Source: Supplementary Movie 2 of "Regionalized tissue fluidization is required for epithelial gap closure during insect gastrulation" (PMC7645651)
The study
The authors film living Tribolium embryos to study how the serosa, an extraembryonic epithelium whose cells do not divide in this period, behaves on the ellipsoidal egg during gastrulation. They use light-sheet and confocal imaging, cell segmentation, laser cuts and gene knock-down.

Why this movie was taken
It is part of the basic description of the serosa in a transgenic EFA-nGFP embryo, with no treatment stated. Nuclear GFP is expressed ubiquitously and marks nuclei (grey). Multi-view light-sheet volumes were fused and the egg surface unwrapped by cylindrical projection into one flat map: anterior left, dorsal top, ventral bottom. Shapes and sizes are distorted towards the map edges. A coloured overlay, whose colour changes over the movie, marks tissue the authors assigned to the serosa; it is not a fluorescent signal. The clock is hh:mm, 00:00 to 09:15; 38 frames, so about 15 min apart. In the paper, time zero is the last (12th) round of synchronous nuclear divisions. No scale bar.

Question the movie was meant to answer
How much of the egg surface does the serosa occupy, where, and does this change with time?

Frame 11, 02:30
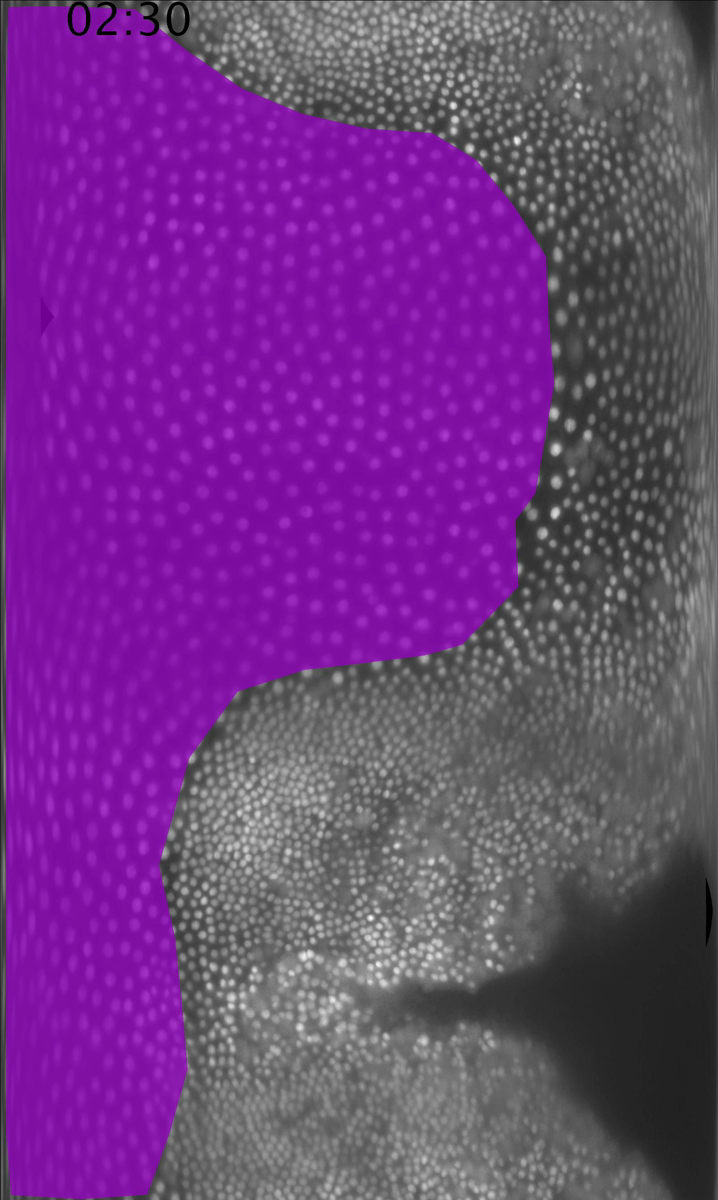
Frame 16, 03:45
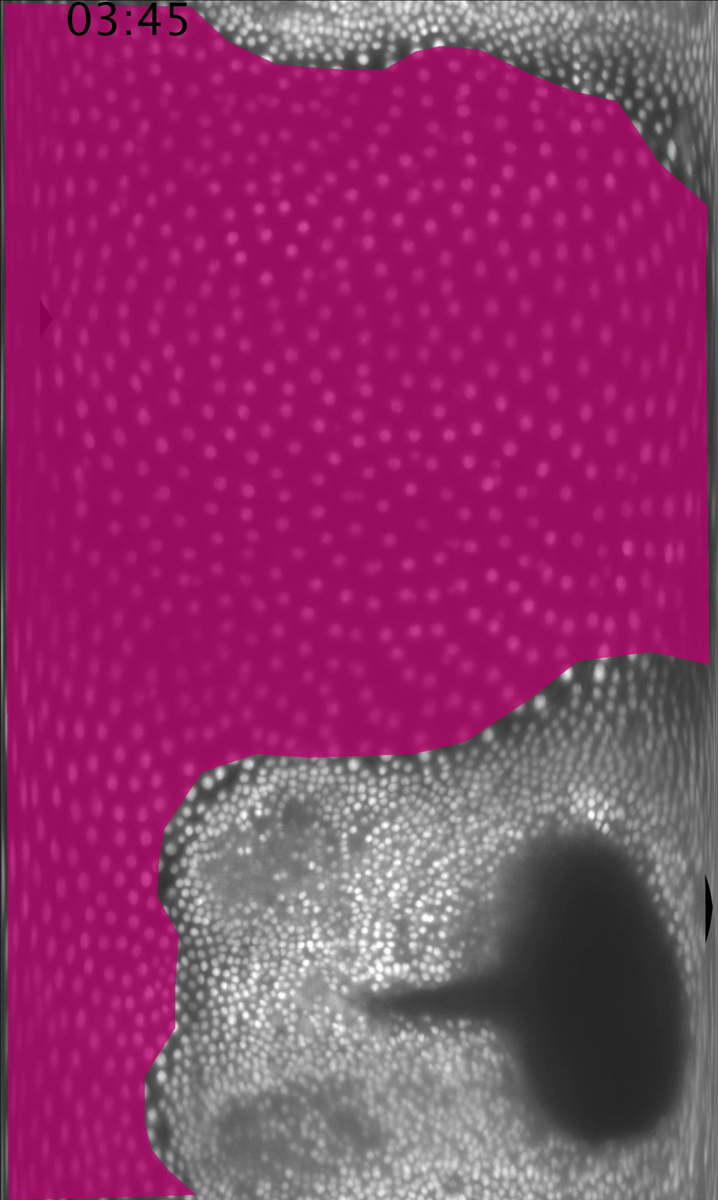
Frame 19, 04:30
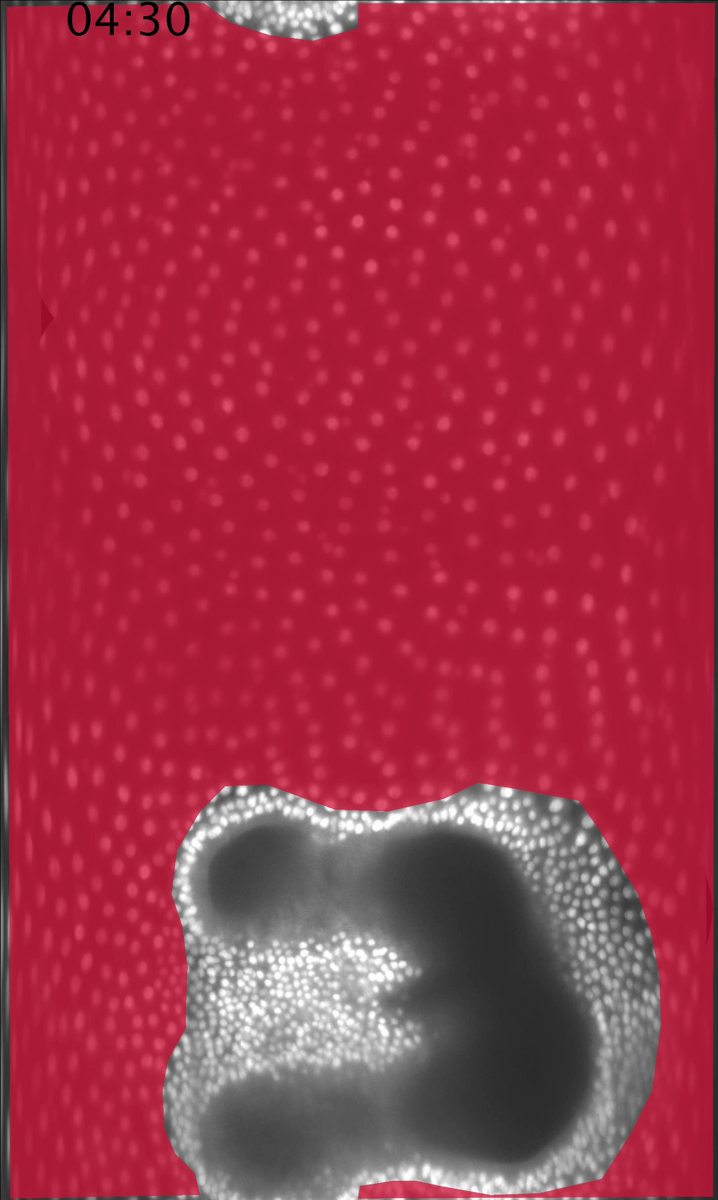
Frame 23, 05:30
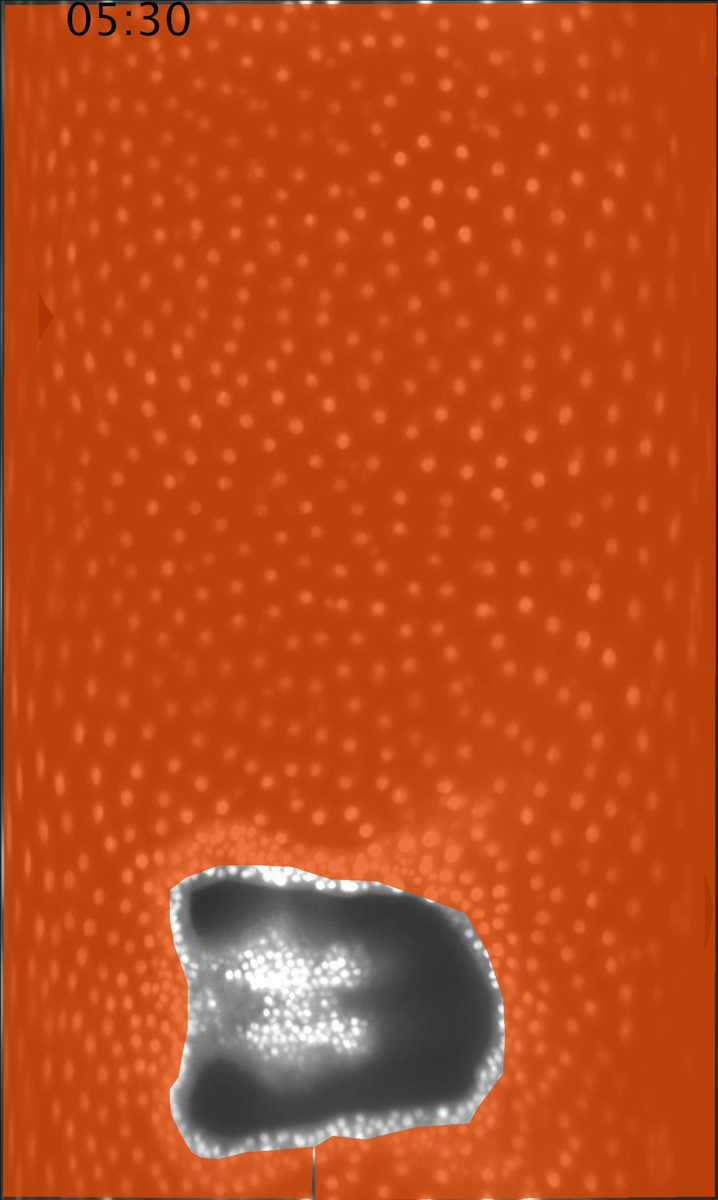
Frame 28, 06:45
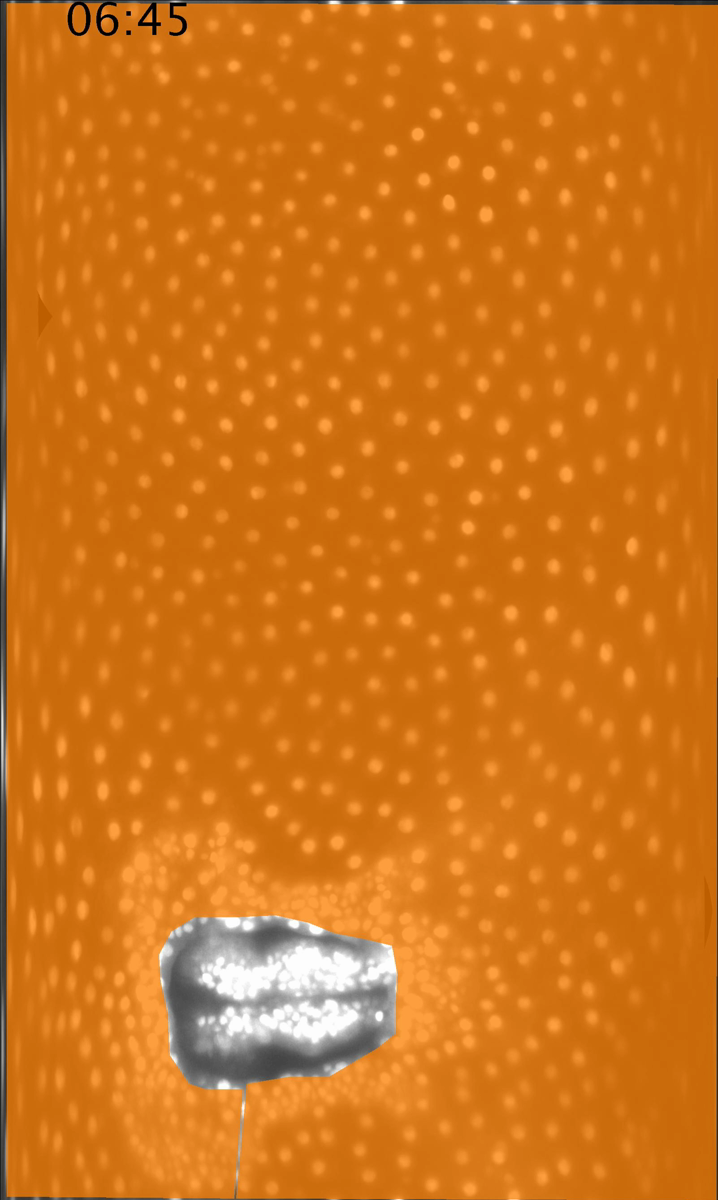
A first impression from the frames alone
The serosa spreads very unevenly: dorsal cells expand early and then stop, while cells beside the window stay crowded. Dorsal serosal nuclei stay single and move apart until about 06:00, then keep their spacing although the window has still to close. Nuclei bordering the window, best seen at 05:45 and 06:30 when the outline leaves rim tissue uncovered, and at the closure site from 08:30, stay much closer together. One non-dividing epithelium therefore seems to behave in two ways: stretch dorsally, then local convergence or rearrangement at the rim. A rim that must shorten has to lose cells from its edge or narrow them. Regional differences in stiffness or in ease of neighbour exchange would explain this, but nuclei show neither tension nor junctions. This may be close to the study's own conclusion. Embryonic nuclei showing through the serosa exaggerate part of the crowding.

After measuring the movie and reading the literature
Beetle egg sheet: roomy dorsally, crowded near closing hole
As a non-dividing cell sheet wraps the beetle egg, its dorsal cells spread early and then nearly stop while cells beside the closing hole stay more crowded, which is part of the source paper's own main conclusion.

What could not be shown comes first. This movie marks only nuclei, 15 minutes apart, so it cannot test junctions, tension or loss of cells from the edge. Crowding at the final closure site could not be separated from the embryo beneath. Most of the crowding seen beside the window is small embryonic nuclei, as depth-coloured Movie 3 makes plain.

Two things survive. Dorsally, area per nucleus doubled between 02:30 and 05:15, then grew little; 115 of 120 nuclei tracked from 05:45 to 08:45 showed about 5% growth and kept 94% of neighbour links. Movie 3 plateaus too. However, only 8-13% of the flat map was still uncovered then, so even uniform spreading would have added only about a tenth. The plateau is real but weak evidence for mechanics.

Anterior to the window, where the layer looks single, I compared nuclei at the same axial position to cancel most projection stretch. Ventral area per nucleus was 0.95 of dorsal at 00:45 (45 and 61 nuclei) and 0.66 at 07:15 (23 and 23). A plain count gave a milder 0.70-0.73, on few nuclei, and the largest late values were lateral, not mid-dorsal. Movie 3 agrees in direction, but its strip may include some show-through.

For rearrangement I used the authors' tracked dots in Movie 5, one embryo. From frame 25 to 73 dorsal dots kept 85 of 90 neighbour links and peripheral dots 94 of 120. Against a story of purely unequal stretching, those peripheral cells were already smaller at the start and both groups grew about twofold.

Crowding does not by itself mean rearrangement. With zen1 knocked down, the ventral cells are even smaller, yet the paper reports no neighbour exchange.

The source paper states the finding as its central result: larger, non-rearranging dorsal cells and smaller, intercalating cells round the window. It reports ventral cells 29% smaller with distortion corrected, edge cells falling from about 75 to 5-6, and lower ventral recoil. Fig 1f plots the dorsal rise and stop; Fig 4 shows the cable and eviction. The reader's interpretation is therefore supported, mostly by the paper's own experiments. Cause remains inferred: the authors call the link between myosin heterogeneity and eviction correlative. Only the matched-position nuclear comparison is additional, and it is minor.

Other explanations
1. Show-through of embryonic nuclei: explains most of the crowding seen by eye at the rim and closure site; as sole cause 0.05, because the Movie 2 strip at x50-120 looks single-layered until about frame 32. It may inflate the Movie 3 ratio (0.47-0.61), whose strip nears the embryo edge.
2. Projection distortion as sole cause: 0.03. At matched x the ratio starts at 0.95 and falls to 0.56-0.70, but the egg is not a perfect body of revolution and I had no distortion correction; the paper did correct its areas.
3. Plateau is only geometry: with 8-13% of the map left, uniform spreading would add about a tenth to cell area; I measured about 5%. So the plateau alone hardly tests two mechanical states. Probability that it explains much of the plateau: 0.5. It does not explain the dorsal-ventral difference.
4. Rim cells start smaller: supported in Movie 5, not in the Movie 2 strip (0.95 at frame 4, not significant).
5. Crowding proves rearrangement: rejected. In zen1 RNAi the ventral cells are smaller still (Fig 5d) yet reported not to exchange neighbours.

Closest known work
PMC7645651 (opened, the source): same finding, by membrane segmentation, tracking, edge counts and laser cuts. Left over here: only a nuclear comparison at matched axial position in Movie 2.
PMC6231767 (opened, passages): in the fly Megaselia non-dividing serosa cells enlarge and spread behind an actin cable, with an early pause in expansion coupled to the yolk sac. Same kind of spreading; in the passages read, the pause is of the whole tissue and no dorsal-versus-rim cell difference is given.
PMC6047830 (opened, passages): Tribolium serosa becomes squamous and closes with an apparent actomyosin cable; no regional comparison in those passages.

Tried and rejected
First linking of Movie 5 dots failed and was discarded; redone by colour with shift correction. Over the full Movie 5 span, 11 of 51 peripheral tracks were lost against 3 of 38 dorsal; frames 25-73 (1 of 51 and 0 of 38 lost) were used instead. Tracking in Movie 2 failed over frames 16-24 (3 of 165) and 12-18 (16 of 233), so early dorsal neighbour retention is untested here. Ventral counts after frame 32 rejected for show-through. Movie 3 bin y1100-1200 gave implausibly large areas at the map edge and was not used alone. Rim-most row in Movie 5: spacing 13.4, 22.0, 16.4, 14.0, 16.8, 16.4 px at frames 1, 15, 30, 45, 60, 73, 11-12 dots, too few for a trend. Edge-cell number was not counted by me. No membrane, tension or cell-loss test is possible with nuclei. One script failed on a syntax error.

